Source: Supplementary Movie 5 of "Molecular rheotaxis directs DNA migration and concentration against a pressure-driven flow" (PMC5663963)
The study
The authors pump a high ionic strength buffer out of a glass microcapillary into a reservoir of dilute DNA in low ionic strength buffer, with no applied electric field, and study how flow rate, time and buffer ions affect the DNA near the orifice. There are no cells.

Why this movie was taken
It is the highest rate (240 psi, "4x") in a flow-rate series with Movies 3 (60 psi) and 4 (120 psi). The capillary has a 10 µm inner diameter. The reservoir holds HindIII-digested lambda phage DNA stained with PicoGreen; grey-level brightness reports stained DNA. Movie 4 used a 50 cm capillary, 100 mM Tris-HCl inside and 10 ng/µL DNA; the same is likely here but not confirmed. The view is probably head-on to the orifice, as stated for Movie 2. Single panel, epifluorescence, 10x air objective; one image per second, assembled at 10x speed. No printed clock or scale bar; when pressure starts is not stated.

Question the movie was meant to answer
How is DNA fluorescence distributed around the orifice over time at this flow rate?

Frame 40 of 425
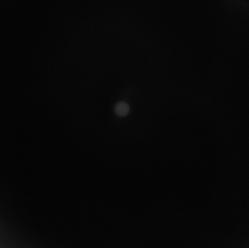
This is a cell-free system: stained lambda DNA fragments (roughly 0.1 to 23 kb) sit in dilute low-salt buffer around a glass capillary that can inject salty buffer. Volume conservation makes the outflow slow steeply with distance; with a 50 cm capillary, 240 psi would give about 1 cm/s inside the bore, but only micrometres to tens of micrometres per second some 100 µm away. Outflow alone should clear DNA from the orifice. The salt gradient may oppose it: if the buffer is Tris-HCl, chloride outruns the bulkier Tris cation, leaving the salty side positive, so the self-generated field would pull anionic DNA inward (diffusiophoresis). Where inward drift matches outflow, DNA could collect. The experiment tests whether, and where, that balance survives at the highest flow.

So far the DNA shows no strong accumulation. For about 38 s nothing gathers; in the last second or two a faint, broad, off-centre haze appears, probably the first captured DNA. It suggests that salty outflow has begun, although pressure onset is not marked. The compact dim disc, probably the bore, and the faint wisp beside it look the same at the capillary without applied flow in Movie 2, so neither reports trapping. The bright corners are probably reservoir seen beyond the capillary's outer edge.

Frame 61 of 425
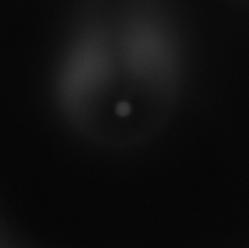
Stained DNA is now concentrating around the orifice faster than the outflow removes it, so a trap does form at this flow rate. The gain is barely visible at first, clear within about 7 s, then continues throughout the 21 s interval on the side where the haze began, building two lobes there and a faint arc around the other side. The capillary disc barely brightens, so a stronger lamp is not the explanation. If the disc is the 10 µm bore, the lobes lie roughly 35–40 µm from its centre.

The dark gap around the disc fits outflow clearing DNA near the orifice, with inward diffusiophoresis matching it farther out. Salt can weaken PicoGreen binding and may deepen that gap, but this would not make the lobes brighter than the reservoir. The lopsided pattern probably reflects a tilted outflow, uneven DNA supply or circulation along the glass; this view cannot separate them.

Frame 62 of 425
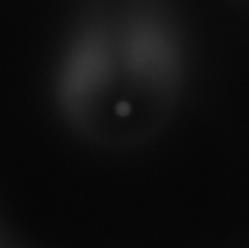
The DNA trap keeps filling without moving over this single second: the two lobes and dark gap hold their places around the bore, while both lobes brighten slightly, at the same steady pace as in the seconds on either side, about 4% per second.

The persistence is informative. If the capillary is 50 cm long, outflow spreading evenly from the bore would run at very roughly 100 µm/s at 30–40 µm, enough to sweep an unopposed DNA cloud out of its place within this second. Something therefore probably opposes the flow or keeps replacing the DNA it removes. Diffusiophoresis toward the salt fits, although a steady lobe need not contain the same molecules throughout, and DNA lying deeper along the viewing axis would meet slower flow. Diffusion alone moves kilobase-sized fragments only a few micrometres per second, so it would barely blur the lobes.

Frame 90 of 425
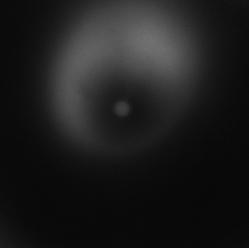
The trap keeps taking in DNA faster than it loses it. Over 28 s stained DNA around the orifice roughly doubles in brightness, with no plateau, while the bore stays about equally bright. Small salt ions diffuse 40 µm in about a second or two, so the local salt gradient should already be near steady state; the continuing rise therefore probably reflects slow delivery of DNA from the reservoir.

The two lobes join into one crescent, which lengthens around one flank; the opposite arc remains weak. Brightening at the lobes themselves means this is more than DNA spreading sideways into the gap.

The trapping zone is lopsided in distance as well as brightness: using the bore as scale, its peak lies about 35–45 µm out on the rich side, but the faint arc only about 25 µm. That fits outflow tilted toward the rich side, though background flow could also displace the ring. The persistent dark gap still suggests outflow prevails close in, while inward diffusiophoresis can balance it farther out.

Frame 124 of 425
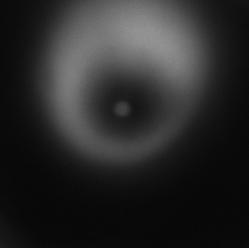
The trap now surrounds the orifice: over 34 s the crescent of stained DNA extends around the poor side and closes into a ring, though it stays faintest on one flank. Brightness rises steadily, by roughly 40% at the rich lobe but well over twofold on the formerly faint arc, while the bore barely changes. Inward drift can therefore balance outflow in every direction seen here, and the lopsidedness is partly one of filling rate. The far side may fill by direct capture from the reservoir or by DNA carried around the ring; the ring fills onward from the crescent's end, which hints at the latter.

Unequal radii persist, about 25 µm on the poor side and 45–50 µm on the rich side, so tilted outflow or background flow still seems likely. The ring has probably moved outward by a few micrometres, as expected if salt building up outside weakens the gradient, but broadening could mimic this. The dark gap persists as DNA accumulates around it.

Two faint DNA-poor spots, about 22 s apart, mark the inner edge of the flank that filled first and vanish within seconds. The second moves inward before it fades, against the outflow, so slow inflow at some depth or an inward-drawn particle is possible.

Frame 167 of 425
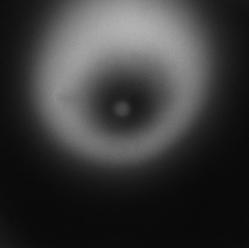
The ring keeps trapping DNA and spreads it more evenly. Over 43 s stained DNA rises by roughly 15–30% on the rich side, 40–60% opposite, and by about three quarters on the formerly faint flank, while the bore barely changes and the gap stays dark. Late filling of that flank supports slow delivery as one cause of lopsidedness. The rich side gains proportionally less mainly because it started brighter; added brightness is similar around much of the ring, so nothing yet shows loss catching up with capture.

The eccentric geometry survives this filling, at about 26 µm on the near side and roughly 50 µm opposite, so flow or salt asymmetry probably sets it. The near-side radius has not grown, which weakens my suggestion that salt build-up pushes the ring outward.

DNA-poor pockets again cross the early-filled flank, opposite the one now catching up. One passes in the first third of the interval and another near its end, about 30 s later, each starting toward the outer edge and drifting inward at about 2–3 µm/s before fading into the gap. Inward travel against the outflow suggests a slow inflow at some depth, or a particle drawn up the salt gradient and disturbing the band. The DNA closes behind the first within seconds, so the trap recovers quickly.

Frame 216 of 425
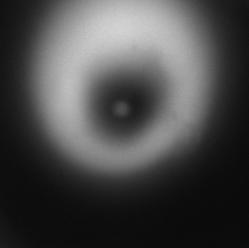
The trap is still capturing more DNA than it loses. Over 49 s total stained-DNA signal in view rises by nearly 30%, about as fast as before, while the bore and surrounding gap stay dim. The gain is shifting, however: the brightest rich side adds about 18%, at roughly two thirds of its earlier rate per second, whereas parts of both flanks add 30% or more. Peak brightness is therefore slowing before total capture does, as expected if DNA spreads from the fullest region, though dye shortage or local loss could contribute.

The balance point holds at about 26–28 µm on the near side until the last few seconds, then steps out to about 30 µm as the gap changes shape. So abrupt a shift fits a wandering outflow better than steady weakening of the salt gradient.

Another DNA-poor pocket enters the early-filled flank near its outer edge and drifts inward, about 35 s after the last; the spacing of these visits has lengthened from roughly 22 s. Soon afterwards a separate dark pocket forms on the gap side of the opposite flank, pushes outward and leaves the band buckled. Passing particles or clumps disturbing the flow could cause this, as could unstable circulation. So far the ring deforms locally without emptying.

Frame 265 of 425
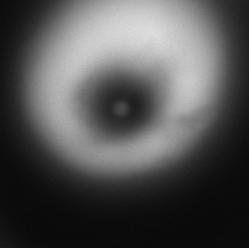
The trap still gains DNA, but unevenly. Over 49 s the brightest rich side adds only about 3–16%, within its own fluctuations, and the flank that filled last about an eighth, while the ring's outer edge spreads several micrometres. Total signal in view still rises by nearly a fifth, so capture is going more into widening the ring than into raising its peak. Redistribution or limited dye could cap the peak while supply continues.

The late-filled flank is now where the trap is least stable. The DNA band bends inward and a DNA-poor pocket appears at its outer edge, drifts inward at about 1 µm/s, and opens onto the gap. The notch then sharpens, reaches back outward almost through the band, and refills. About 38 s after the first pocket entered, the band bends inward again and another enters at nearly the same place. One repeat only hints at a cycle, but it makes randomly passing particles less likely than I suggested. Pump pulsation should disturb every side, so a local circulation or flow instability, perhaps from salt-driven flow along the glass or a stuck clump, fits better. The bore and dark gap persist, so outflow continues to dominate close in.

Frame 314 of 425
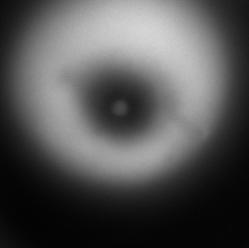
The trap has nearly stopped gaining DNA at its brightest points and is now mostly redistributing it. Over 49 s the rich side is flat or slightly dimmer. One flank dims by roughly a tenth while its band broadens and its outer edge moves out by very roughly 8 µm. Total signal in view dips, then ends about 8% higher, so net capture continues at about half its earlier pace. Loss approaching supply would fit, but bleaching, limited dye or DNA passing out of view could also flatten the signal.

The balance point wanders: the ring first narrows sideways, drawing the gap out toward the rich side, then widens again by the end. This favours a shifting outflow or circulation over steady weakening of the salt gradient.

The unstable flank repeats its sequence: the pocket drifts inward to the gap about 38 s after the previous one did, a streak reaches back outward, the band largely refills, and a third pocket enters at nearly the same outer place about 35 s after the second, then moves inward more slowly. Another DNA-poor pocket enters the flank across the orifice, so a clump stuck on one flank is not the whole cause. The dark gap persists, so outflow still dominates close in.

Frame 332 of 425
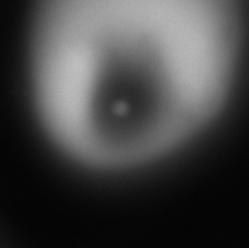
The trap loses its stable shape: over 18 s the whole ring leans toward the rich side, slowly at first and then abruptly in the last 6 s or so. The DNA-poor gap stretches toward the rich side, while stained DNA fades by roughly 40% on the near side and a sixth or so on the rich side. One flank instead brightens modestly as its outer edge moves inward by about 10 µm, so bleaching or dye shortage cannot explain the pattern.

Because opposite sides change together while the bore stays put, the outflow or surrounding circulation has probably tilted, carrying the salt gradient and balance point with it. A simple pressure drop should draw the ring inward more evenly. Total signal in view falls by nearly a fifth, far more than the brightening flank regains, so DNA has escaped, moved beyond the view or left focus; the ring already reaches the view's edge on the rich side. The gap and bore brighten together, which fits DNA swept across the line of sight better than DNA entering the outflow itself. The trap survived local notches, but this shift reorganises it globally.

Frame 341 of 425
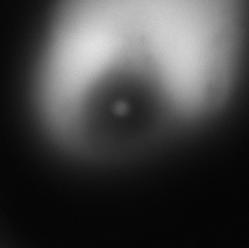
The trap opens on its near side: within 9 s the closed ring becomes a horseshoe, its DNA concentrated in two lobes flanking the rich side. The near-side arc loses roughly half its brightness, while the lobes gain 15–20%, the bore ends only slightly dimmer and total signal in view falls by just a few percent. Much of the missing DNA has therefore probably been carried around the ring rather than lost, although some may have left the focal plane or the trap. One lobe's peak slides around the orifice toward the middle of the rich side by about 16 µm, at nearly 2 µm/s. That is slow for the outflow itself but plausible for a small imbalance between outflow and inward drift.

The gap's extension toward the rich side now partly refills, and its darkest part shifts toward the near side. That weakens my suggestion of an outflow simply tilted toward the rich side. The outflow may have swung back toward the near side, or a crossflow or circulation may be sweeping DNA away from it. Capture persists, but the balance no longer holds DNA evenly all the way around.

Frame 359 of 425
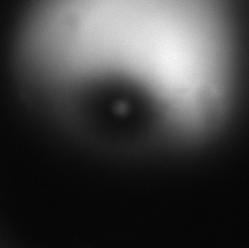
The trap collapses from a two-lobed horseshoe into a one-sided DNA cap, while close to the orifice the gap becomes rounder. Over the first 6–9 s one lobe slides toward the rich side, its flank losing about half its brightness; DNA then closes the wedge between the lobes. From about 12 s the opposite lobe becomes the clear peak, settling roughly 45–50 µm from the bore. Total signal in view falls only slightly, so DNA has probably been carried around the orifice, though the abandoned lobe's outer edge also spreads outward by very roughly 20 µm, so some may be escaping.

The rounder gap suggests that outflow near the bore is fairly even, favouring a crossflow or circulation farther out over a tilted jet. The gap and bore dim together, as if the veil of DNA along the line of sight had thinned. Capture persists on the rich side, where new DNA-poor notches cut the surviving lobe's tail, so the flow still seems unsettled.

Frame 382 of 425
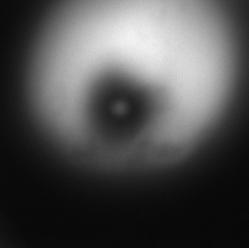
The trap recovers: over 23 s the one-sided cap spreads around both flanks into a nearly closed ring, with only a dim bridge on the near side. The abandoned flank nearly triples in brightness, fastest between about 12 and 19 s, while its outer edge draws inward. The rich side does not fade to pay for this, and total signal in view rises by nearly a fifth, so the refill is more than DNA shuffled around the visible ring. Displaced DNA may have returned from outside the view or focus, or fresh DNA may have been captured: the net gain is about as fast as the quickest early filling, so either is possible.

DNA-poor patches act as tracers, drifting along both flanks toward the near side at roughly 2–3 µm/s, while the peak slides back to the middle of the rich side, about 45 µm from the bore. Material moving the same way on both flanks suggests that the crossflow or circulation has weakened or reversed, letting the salt-driven balance re-form.

The gap and bore brighten slightly again, consistent with DNA returning along the line of sight. The gap also narrows and grows a pointed corner, so the flow remains uneven.

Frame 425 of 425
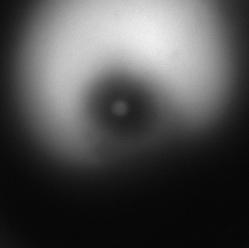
The recovery I described was temporary: the near-side bridge brightens for about another 8 s, then the DNA trap reopens into a horseshoe. Most of the change comes between roughly 10 and 30 s. The bridge loses nearly half its brightness, and the end of one flank retreats toward the rich side at roughly 1 µm/s. The other flank spreads outward by several micrometres, brightens slightly and late on regrows a faint tail. Total signal in view falls by about 9% during the opening and later recovers about half of that. Some DNA was therefore probably carried around the orifice, while some left the view or focus, or escaped.

This second opening, about a minute after the first, favours a recurring crossflow or circulation over a one-off disturbance. The ring's sharp internal detail fades while the bore becomes crisper, so a focus shift could make the flow look calmer, but it would not empty one side selectively.

The peak lies about 50 µm from the bore, somewhat farther than at the start, with the dark gap intact. Inward drift, probably diffusiophoresis, thus still captures DNA at this flow rate, but the balance never settles into a stable, even ring.

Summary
Salty buffer leaving the orifice pushes DNA outward, while the salt gradient it creates probably pulls anionic DNA inward by diffusiophoresis. Outflow weakens faster with distance, so DNA collects where the two match. If each frame is one second and the disc is the 10 µm bore, DNA began to gather at about 39 s. It built up as two lobes by 61 s, a crescent by 90 s and a closed, eccentric ring by 124 s, with a DNA-poor gap around the bore. The ring then gained DNA and evened out; its brightest side slowed after about 167 s and stopped rising by about 265 s, while total signal still crept up to 314 s as the ring widened. Its shape then failed: it leaned from about 314 s, opened into a horseshoe by 341 s, became a one-sided cap by 359 s, nearly closed by 382 s and reopened by 425 s. Some DNA was probably carried around the orifice, but total signal also fell by about a fifth as the ring leaned and rose again as it re-closed, so DNA left the view, the focus or the trap and was later returned or replaced.

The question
At this flow rate, DNA fluorescence forms a lopsided ring around a dim gap, not a plug at the orifice. Frames 61–124 show the ring forming, 167–265 show it filling and 332–425 show it repeatedly breaking open and partly recovering. Once closed, its rich side peaks mostly 45–55 µm from the bore and the near side at about 25–30 µm. In the companion movies, DNA at 60 psi covers the orifice, and at 120 psi it forms a ring about 15–22 µm out whose gap later fills. A wider, lasting gap at 240 psi fits stronger outflow, though each rate is a single run. The movie answers clearly for the pattern in this view, but only partly overall: depth is unresolved, pressure onset is unmarked and the rich side reaches the view's edge. Brightness need not equal DNA concentration, and the mechanism cannot be judged from it.

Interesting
First, after the ring opens, its brightest point stays mostly 40–55 µm from the bore while sliding about 90° around it (332–359 s). The trap may hold DNA fairly firmly in radius but only weakly in angle, so a slight crossflow could redistribute it. I am moderately confident; neutral tracer beads, side-view imaging and a recentred capillary would test this.

Second, DNA-poor pockets repeatedly enter the ring near its outer edge and drift inward at about 1–3 µm/s, against the outflow. One flank shows them about 22 to 35 s apart, with lengthening intervals (about 92–205 s); the other then shows them every 35–40 s, with streaks reaching back outward (220–314 s). Slow inflow at some depth, salt-driven wall flow or drifting clumps could cause this. The inward motion is clear, the cause is not; longer recordings, lower DNA concentration, tracer beads and coated glass would separate these causes.

Third, the gap stays dim while DNA accumulates around it. I am fairly confident that outflow clears it, but less sure how much DNA remains there, because salt can weaken PicoGreen binding. Covalently labelled DNA would show this; single-length fragments in different labels would reveal whether fragment size sets position or the band's breadth.

